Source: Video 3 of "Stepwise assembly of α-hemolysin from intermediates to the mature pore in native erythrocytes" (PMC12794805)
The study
The authors mix purified recombinant α-hemolysin, a small pore-forming toxin that acts on cell membranes, with red blood cells isolated from rabbit blood. They follow the cells by light microscopy and electron microscopy, and study the toxin on the membrane by cryo-EM.

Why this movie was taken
It is the time-lapse fluorescence part of the description of toxin-treated red blood cells. Washed rabbit red blood cells incubated with α-hemolysin are imaged on a confocal microscope (40× oil objective). The only colour, red, is Nile red, a lipophilic dye added just before imaging to label cell membranes (excitation 540 nm, emission 565-610 nm). Single panel, 69 frames, no clock printed. The frame interval is not stated; related still images in the paper cover about 10 min from toxin addition. The toxin concentration for this movie is not clearly stated. Scale bar 14 µm.

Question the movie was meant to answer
What, if anything, happens to the shape and membrane of red blood cells over time in the presence of the toxin?

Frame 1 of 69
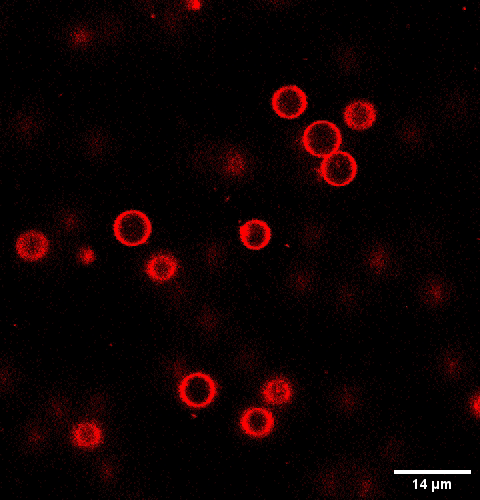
These are washed rabbit red blood cells, each essentially a bag of haemoglobin bounded by a lipid bilayer tethered to a spectrin-actin skeleton. With no nucleus or internal membranes, nearly all the Nile red reports the plasma membrane. A healthy cell is a biconcave disc, with more membrane than its volume needs, and ion pumps keep its volume steady. From other work, α-hemolysin monomers bind the surface, assemble into heptamers and insert a β-barrel pore. Ions and water then pass through while haemoglobin is retained, so the cell swells osmotically and may lyse. Rabbit cells are exceptionally sensitive. The movie asks how membrane and shape respond.

At this point the membranes look continuous: cells cut near their middle show smooth, closed rings about 6-7 µm across around dark interiors, with no spikes or obvious gaps. The hazier, filled discs are probably cells cut near their caps. Every outline is round and none is dumbbell-shaped; with such clear interiors, this suggests that many cells are already swollen towards spheres, although flat-lying discs cannot be excluded. One central cell has a thicker patch on one side, perhaps an early membrane irregularity. Nile red cannot show whether haemoglobin remains inside or pores have formed.

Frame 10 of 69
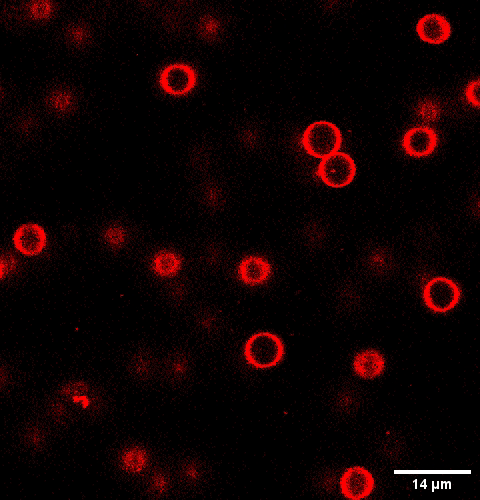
The red cells hold their volume over this interval, and their membranes stay largely intact. The touching pair, which remains in place while most neighbours drift through, is the best internal comparison: both cells keep closed outlines about 6.5-7 µm across, with no measurable swelling or collapse. Suspended cells passing by also appear round, never disc-like in side view. That strengthens the earlier inference that these cells are already near-spherical, probably with little spare membrane left for expansion.

A minority look less regular: a few passing cells carry a small Nile red-rich bump at the rim, and a bright, irregular lipid-rich clump now lies at lower left. These could be early membrane blebs or shed fragments, but adhering debris would look similar, and the cells leave before any bump can be followed. The lower cell of the pair has a faint spot inside its outline, too small to call internalised membrane. Pores may be leaking ions already, but Nile red cannot report that.

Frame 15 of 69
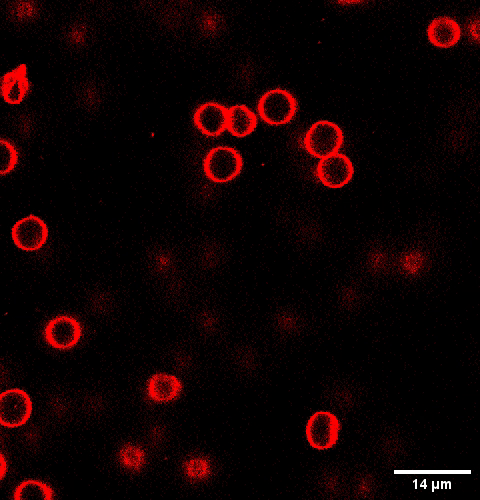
At least one red cell now has a grossly disorganised membrane, while most neighbours remain closed and round. Near the left edge, what is probably a single drifting cell first shows a broken-looking outline, then a ring with membrane across its interior and a Nile red-rich clump on one side, and now a narrow, pointed profile with a small lumen. Rotation through the optical section could explain part of this sequence, but not so much folded membrane. Pore-driven ion and calcium entry could weaken the bilayer's attachment to the spectrin skeleton, or the cell may have lysed and crumpled; Nile red cannot separate these.

A lower cell is oval, with one side thickened and flattened, so the earlier view that passing cells are uniformly round needs softening. The touching pair keeps its size and smooth outlines, and the spot inside its lower cell did not persist. Damage is therefore uneven, perhaps reflecting differences in bound toxin or in each cell's tolerance.

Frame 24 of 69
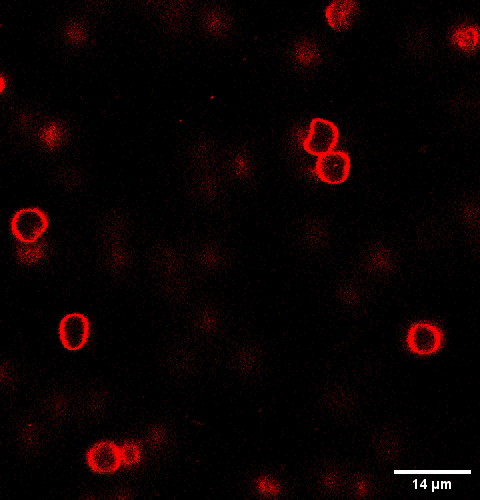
The upper cell of the touching pair is now buckling inward, the clearest shape change yet in a cell followed throughout. Its smooth circle first gains a corner, then one side flattens and sinks into a dent that deepens steadily, while its contact with the lower cell stays put, making simple rotation less likely. The cross-section enclosed by its membrane falls from about 30 to 25 µm², yet its contour stays near 20 µm, so the cell is losing contents rather than membrane. The lower partner loses about 9% of its section and flattens on one side. The slow-moving far-left cell flattens at its lower right, so the change reaches cells that looked intact.

Swelling alone should tighten a cell, not dent it. Falling volume inside an unchanged envelope is therefore the best reading: the cells were probably swollen spheres and are now deflating, perhaps because calcium entry opened potassium channels, or because haemoglobin leaked out and relieved internal pressure. A toxin- or skeleton-driven bias could decide that the slack membrane bends inward. Nile red reports none of these.

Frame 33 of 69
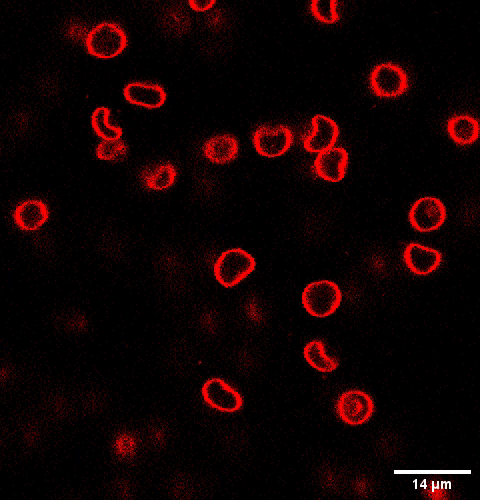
The red cells are folding inward into cup-like shapes resembling stomatocytes, and the change now extends well beyond one cell. In the touching pair, the upper cell's dent deepens into a kidney-shaped profile and its lower partner buckles too, while both stay in contact. Their membrane contours keep the same length, about 20 and 19 µm, as the enclosed sections shrink to about 23 µm² each. Among drifting cells, only about a third of in-focus outlines are now round, against roughly three quarters up to frame 15. Several are crescents or have one flattened side, and one round cell encloses an inner Nile red ring, as expected for a cup cut across its hollow.

A one-sided hollow requires spare membrane relative to volume, so solute or haemoglobin loss could probably make room for it, with an imbalance between bilayer leaflets favouring the inward direction; Nile red cannot distinguish them. Flattened profiles have become common only now. Their absence among the many drifting cells in the early frames, whose centres were dark, supports swollen spheres then rather than discs that all happened to lie flat. Because many cells are newly arrived, the pair remains the best evidence of change over time.

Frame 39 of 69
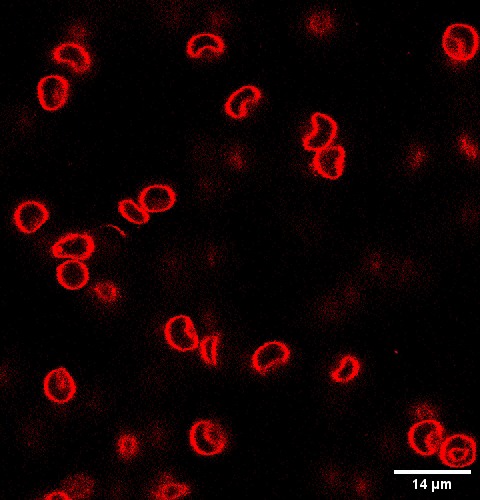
The red cells are still cupping, and many now enclose deeper or more folded membrane. In the touching pair, the upper cell deflates only slightly, keeping its hollow and a closed outline, while the lower cell loses about a tenth of its enclosed section and gains more Nile red-labelled membrane inside its outline. A new resident has come into focus at lower left, already carrying a Nile red-rich patch on one side. Many drifting neighbours are crescents or have inward-curving folds; one briefly shows two bright internal spots and a small outward projection. These folds probably remain continuous with the surface, since one optical section can make a deep cup look like a separate inner ring, but pinched-off vesicles are possible.

Such folding requires excess membrane for the remaining volume and a bias toward inward curvature, perhaps from toxin acting on the bilayer or skeleton. Widespread fragmentation is not evident, though haemoglobin leakage would be invisible here. The far-left cell is flattened along its lower right side but has no deep hollow, so responses still differ in extent. A thin, curved Nile red-labelled strand could be a membrane tether or a shed fragment.

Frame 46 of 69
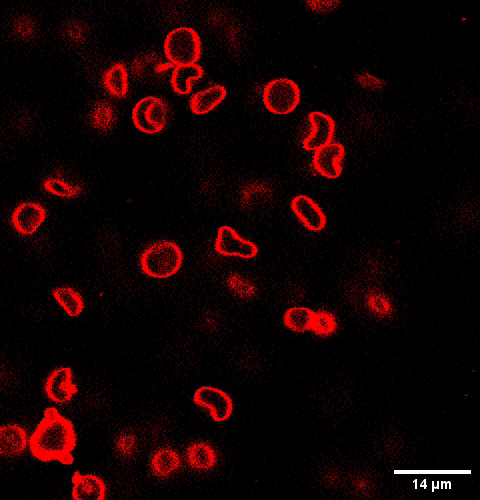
The red cells keep converting spare membrane into inward folds, and the pair shows it best: the lower cell's shallow indentation sharpens into a notch, while its upper partner's hollow deepens and its outline narrows. Both remain closed and in contact, so this is continued bending rather than visible rupture. At lower left, the resident cell with the Nile red-rich patch changes from a rounded outline to a crescent, with the patch now an irregular knot at its concave side. The knot was there before the crescent, so it may be a collapsed fold, internal vesicles or attached membrane that the growing hollow exposes or turns into view.

Outward deformation appears too. A strongly stained, angular cell with several knobs has drifted in, suggesting blebs on a badly damaged cell or ghost, though its history is unseen. Some passing cells trail thin strands, one over 10 µm long, probably membrane tethers. Local detachment of bilayer from the spectrin skeleton could allow both. The far-left cell has a smaller section than before and a flat, sometimes slightly concave lower right side, so it is deflating as well, only with a shallower dent.

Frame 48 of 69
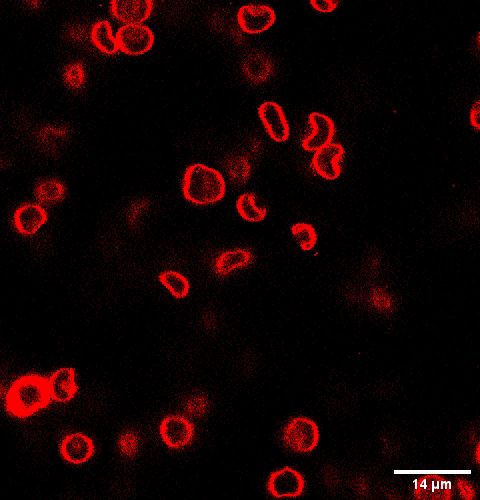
The red cells change little over this short interval, but the direction is the same as before. Both cells of the touching pair keep their hollows, closed outlines and contact, and their enclosed sections are again marginally smaller, so this is a slow deflation in progress rather than a settled shape. Newly arrived neighbours range from shallow dents to deep cups, consistent with cells at different stages or cut at different angles. Several smooth circles and ovals remain. The far-left cell keeps its flattened lower right side.

The folded cell at lower left keeps its Nile red-rich knot, but the knot projects less, so it may be a mobile or tilting fold rather than a fixed bleb. Beside it is a very strongly stained cell, probably the knobbed one seen before, now rounder with no clear knobs. Its rim is far too thick for one membrane, even allowing for saturation. Earlier I suggested a damaged cell or ghost; a contaminating white cell, with membrane-rich cytoplasm around a dark nucleus, is also possible.

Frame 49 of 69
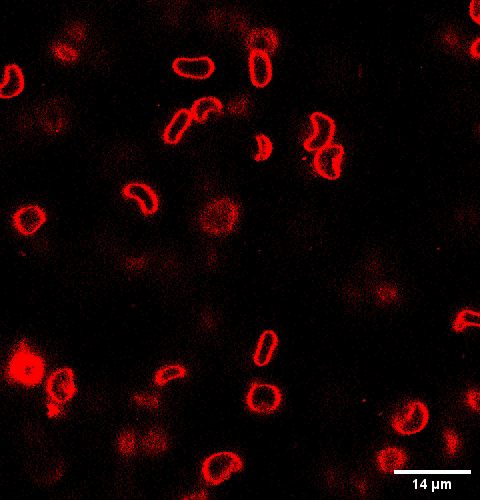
The red cells keep their folded shapes, with the pair nearly unchanged and still closed, so this single step mainly adds new cells to the sample. Among these, narrow profiles about 3-4 µm by 6-8 µm look like flattened discs cut edge-on, while crescents and C-shapes look like cups. Both have ample membrane for their volume, which argues against widespread osmotic swelling at this stage. The far-left stationary cell stays angular and flattened along its lower right edge but forms no clear hollow.

At lower left, the folded cell's open notch now looks closed over, with its Nile red-rich membrane inside the outline. The fold may have deepened or sealed, but a slight tilt could look the same. A Nile red-rich clump now touches its lower edge, perhaps shed membrane or debris that drifted in, since no budding is visible. The strongly stained neighbour has shifted and its dark centre has shrunk to a spot, probably through a changed section plane; its identity remains unresolved.

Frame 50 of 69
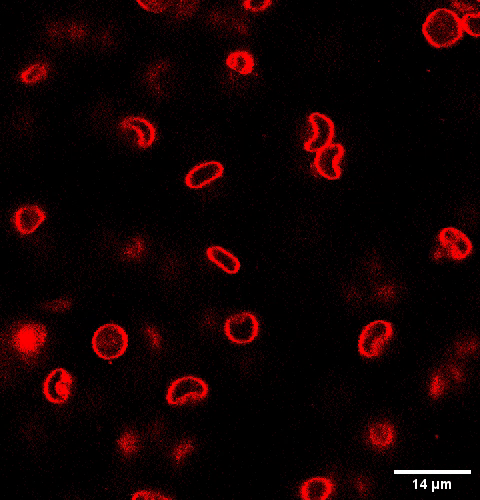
The cupped red cells stay folded, and the folds look movable and still open to the outside rather than sealed off. At lower left, the anchored cell that seemed closed over is again a crescent with a dense Nile red-rich knot in its hollow. That weakens my suggestion that its fold had sealed; a tilt or a flexing fold fits better. The clump that touched its lower edge is gone, so it was probably only loosely attached or drifting by. In the pair, the lower cell's notch now reads as a clear, open indentation, and the upper cell is unchanged.

The far-left cell has drawn out a blunt corner but still lacks a hollow, so it may be deforming slowly or simply tilting. Among new arrivals, one cell at right has membrane dividing its lumen in two, as expected for a deep fold reaching the opposite wall. Smooth circles of 6.5-7 µm also appear, either less affected cells or cups and discs viewed face-on.

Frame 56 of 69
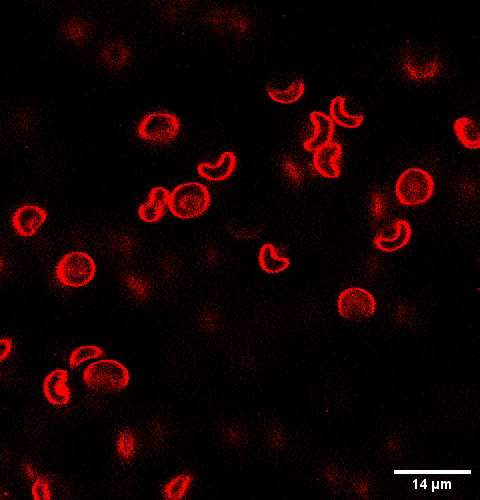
The resident red cells are all still deflating inside an unchanged envelope. In the pair, the enclosed section of each cell drops to about 18 µm², from about 19.5 at the start of the interval, with no shortening of the membrane contour; the upper cell narrows, and the lower cell's notch varies in shape and gathers more membrane at its edge. The lower-left cell narrows to a slimmer crescent and keeps its dense knot.

The far-left cell shows a clearer notch in its flattened lower right side early in the interval, and Nile red-labelled membrane then stays inside its outline. Since that side was already flat and the cell has been shrinking in section since around frame 30, this is a shallower or differently angled version of the same folding, rather than resistance to the toxin.

Among new arrivals, thin-walled crescents are common, and one cell briefly shows two concentric membrane rings around a dark centre, as expected for a cup cut straight across its hollow. Such thin profiles indicate low volume for the membrane area, arguing against swelling as the prevailing state. Outward change is rarer: one passing cell carries a small knob, probably a bleb or adherent fragment.

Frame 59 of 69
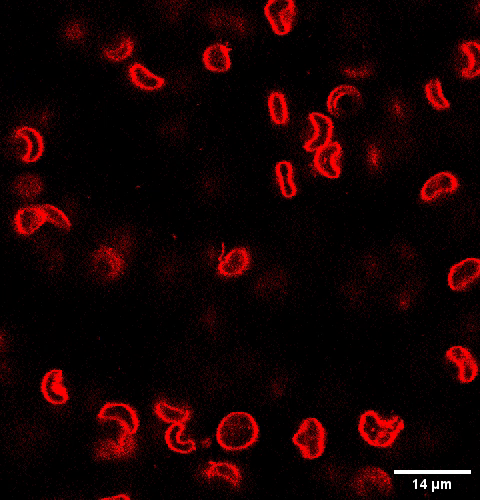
The resident red cells keep their inward folds and continue to thin, while more passing cells now show outward membrane disruption. The touching pair retains both hollows and closed outlines, but the enclosed section of each cell is now about 17 µm², so cupping is persistent without being finished. The lower-left cell keeps its dense knot. The far-left cell still has Nile red inside its outline, but its notch has not clearly deepened and a neighbour now overlaps it.

Among new arrivals, one cell at lower right combines a deep notch and a beaded, lobed edge with several internal membrane spots, another bears a strand about 3-4 µm long, and a third has tiny projections on its rim. This fits blebbing, tubulation and perhaps vesiculation where bilayer has probably detached from the spectrin skeleton, although their histories are unseen and attached fragments could contribute.

Other cells show dumbbell profiles, as expected for biconcave discs cut edge-on, so not every cell is cupped. A smooth circle about 7.5 µm across could be such a disc seen face-on or a swollen cell.

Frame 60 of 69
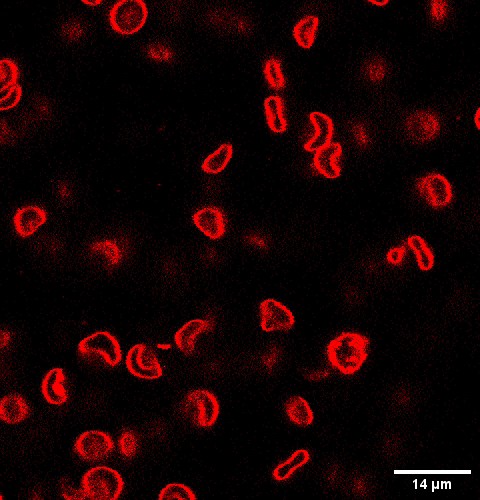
The resident red cells hold their folded shapes across this single step: the touching pair keeps both hollows and closed outlines, and the lower-left cell keeps its dense knot. The far-left cell, no longer overlapped, still has a flattened to slightly concave lower right side with hazy Nile red inside it. That fits a shallow inward fold, less advanced than in the other resident cells.

Newly arrived cells add possible signs of membrane loss. A closed ring about 3 µm across lies beside a narrow, waisted cell, and a free rod about 2.5 µm long lies between two cups. These are probably a shed vesicle and a tubule fragment, but no release is seen; a platelet, a grazed cell tip or debris could look similar. The lobed cell with internal spots has very probably drifted up from its place near the lower right edge and turned: it now shows as a strongly stained, closed outline with a thick, uneven rim and internal clumps. That suggests extensive folding or vesiculation, though a contaminating white cell remains possible. Smooth circles and waisted discs persist, so damage is still uneven.

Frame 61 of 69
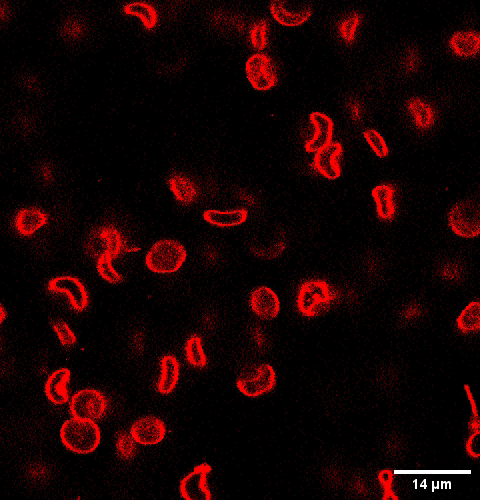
The resident red cells hold their inward folds, while a passing cell gives the clearest sign so far of membrane being drawn outward. The touching pair keeps both hollows and its contact, and the lower-left cell keeps its dense knot. The far-left cell shows a small pointed corner and no clear notch in this section, so its fold is shallow and may be tilting or flexing.

At the lower right edge, a straight, Nile red-labelled process about 6 µm long leads toward a ring-shaped cell through a bright knot, probably a membrane tubule pulled from that cell, although its formation is not seen and overlap could mimic the junction. Local loss of skeleton attachment could permit it. At the bottom edge, a small ring joined by a thin waist to a second lobe is cut off by the field; it is more likely a waisted disc seen edge-on, like others in view, than a budding vesicle. The strongly stained cell with internal spots has drifted on and now shows a deep inward notch. Crescents, flattened profiles and smooth circles still coexist, so responses remain mixed.

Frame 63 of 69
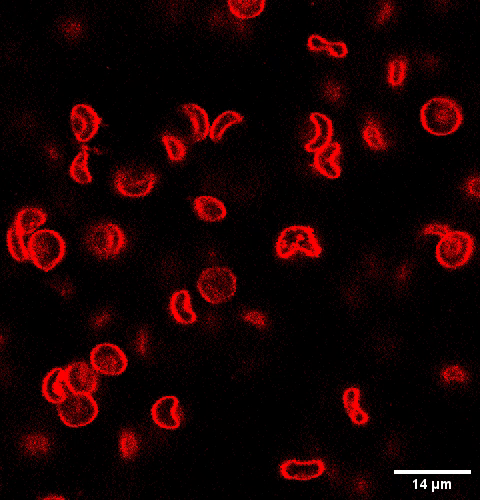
The resident red cells keep their folded shapes. In the touching pair, the upper cell is almost unchanged over this step, and the lower cell's notch looks narrower and deeper, though its outline has flickered like this before. The lower-left cell keeps its knot, while the far-left cell is crowded by overlapping neighbours and cannot be judged.

Two newly arrived cells, each about 7 µm long, have rounded lobes joined by a very thin waist, as expected for biconcave discs cut edge-on whose dimples nearly meet. Such cells have a volume far below what their membrane could hold.

The strongly stained cell followed since it entered near the lower right edge is now cup-shaped, with a thick, uneven rim and several internal spots. Its repeated hollow makes a heavily folded or vesiculating red cell somewhat more plausible than a white cell. Short projections on a few cells again suggest limited outward disruption.

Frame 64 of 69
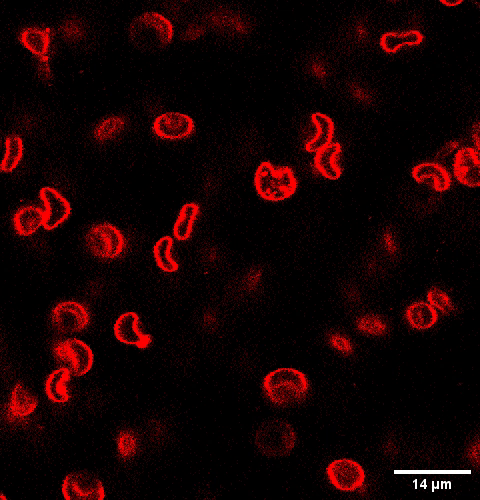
The resident red cells remain cupped, with some flexibility in their folds. In the touching pair, the upper cell is unchanged, while the lower cell's notch relaxes into a broad, smooth hollow, so its narrowing in frame 63 was flexing or tilt rather than progressive deepening. The lower-left cell keeps its dense knot, now less obscured by neighbours. The far-left cell is still in its place, with one neighbour against its upper right side; its lower right side remains flattened, without a deep hollow.

The strongly stained cell has drifted and tumbled: it now lies closer to the pair, with its notch facing the other way and several internal Nile red spots retained. Surviving rotation makes these more likely real folds or vesicles, though its identity is still uncertain.

Outward deformation also appears among new arrivals: one crescent carries a bright knob about 2 µm wide at its tip, and an angular cell trails an uneven strand. These are probably a bleb and a tether, but neither is seen forming. Biconcave profiles persist too, so damage remains uneven.

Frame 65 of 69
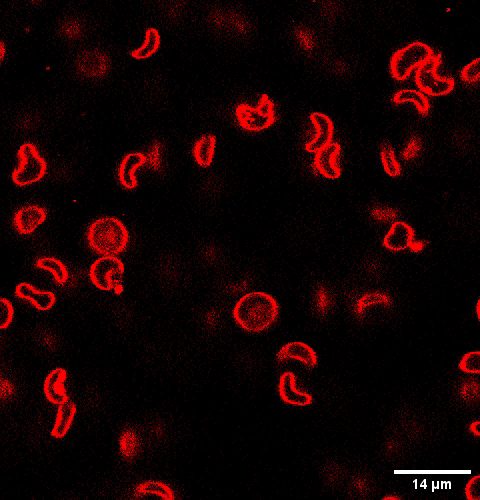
The resident red cells remain folded inward over this step. In the touching pair, the upper cell keeps its hollow, while membrane bunches against the middle of the lower cell's hollow, a change no larger than its earlier flexing. The lower-left cell keeps its knot. The far-left cell, free of its neighbour again, is longer and narrower than before, with a flat, slightly indented lower right side and about two thirds of its earlier cross-section. It is therefore losing volume like the other residents, with a shallower fold.

Among new arrivals, one cell bears a Nile red-rich knob about 2 µm wide with a faint tail, and a cup has small beads at the mouth of its hooked fold. These are probably blebs or vesiculating membrane, though adherent fragments remain possible. The strongly stained cell has drifted again, now with a deeper-looking notch and a projecting horn.

Two smooth circles 7-8 µm across have hazy Nile red centres, as expected for discs or cups whose dimple lies near the optical section, so roundness need not mean swelling.

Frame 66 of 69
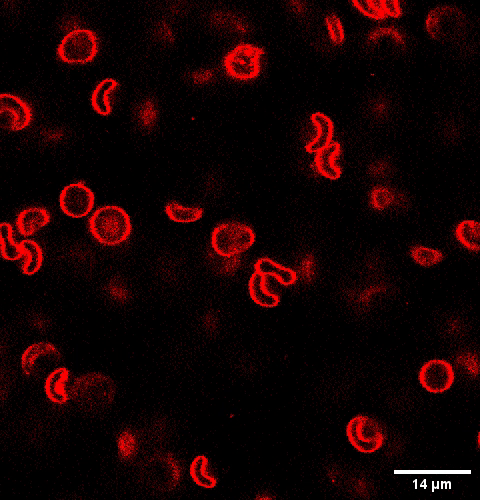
The resident red cells stay cupped over this step. In the touching pair, the upper cell is nearly unchanged and the lower cell still has membrane bunched in the middle of its hollow, no more than its earlier flexing. The lower-left cell keeps its knot, and the far-left cell remains shallowly indented at its lower right, among new neighbours.

Two passing cells show a curved inner membrane line within a rounded outline, as expected for cups cut obliquely. The strongly stained cell has tumbled again: its notch now looks almost closed, but its thick rim and internal spots persist, favouring real folds or vesicles.

Round outlines now have two likely origins. One large ring with a hazy Nile red centre is probably a disc or cup seen face-on. Two smaller rings have dark interiors and membranes about 5.3-5.6 µm across; as spheres they would hold roughly 75-95 fL, against about 70 fL for a normal rabbit red cell (PMC10891711). They could therefore be mildly swollen cells that have not collapsed, although cups cut near the rim would look similar. One bears a tiny rim bump, possibly a bleb.

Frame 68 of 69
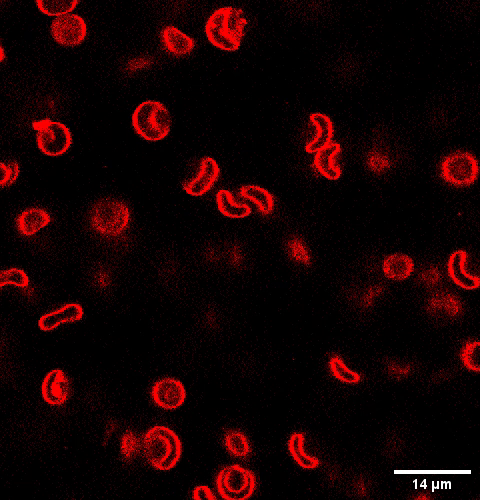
The resident red cells are folded inward more tightly than ever near the end of the movie. In the touching pair, both cells keep their hollows and closed outlines, and each now encloses about 15 µm² of section, roughly half of what it held when round. The lower-left cell's Nile red-rich knot is again ringed by a nearly complete outline, but it reopened after looking like this in frame 49, so tilt or flexing is likelier than sealing. The far-left cell is narrower than before, with only a shallow indentation.

Among passing cells, two show a membrane ring nested inside the outer one, as expected for deep cups cut across the hollow, though internal vesicles are possible. Crescents and a waisted disc persist.

The strongly stained cell, tumbled again, now opens a wide notch with a ragged, beaded margin, which favours a folded, vesiculating red cell over a white cell. Another cell bears a Nile red-rich projection about 3 µm long, probably a bleb or attached fragment. Local bilayer detachment from the spectrin skeleton could explain both, but neither is seen forming, and haemoglobin loss remains untested.

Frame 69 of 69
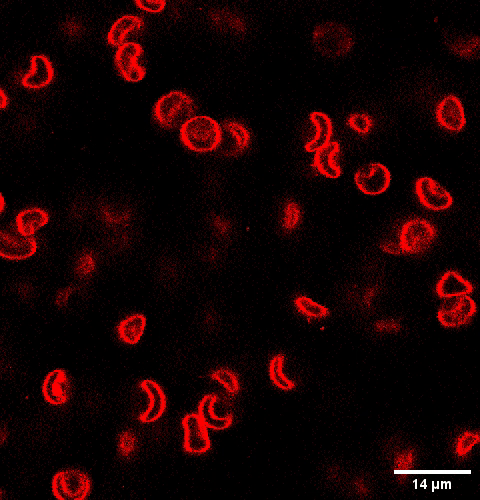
The resident red cells end the movie folded inward and not visibly ruptured. Both cells of the touching pair keep their hollows and contact; each encloses roughly half the section it had when round, within a membrane contour of nearly unchanged length. So the cells have lost much of their volume but little visible membrane. The lower-left cell keeps its Nile red-rich knot. The far-left cell now looks kidney-shaped, with a clearer hollow at its lower right, extending the flattening already present there, although a neighbour pressing against or overlapping that side could contribute.

Most newly arrived cells are crescents or cups. One round cell has a short membrane fold projecting inward from its rim, probably a narrow invagination or the edge of a tilted cup. A flattened cell bears a tiny projection with a separate speck just beyond it, perhaps blebbing and a shed vesicle, but no release is seen.

Toxin pores probably shift the balance between volume, bilayer and spectrin skeleton toward deflation and inward bending. This movie has no untreated cells for comparison, and Nile red cannot test pore formation or haemoglobin loss.

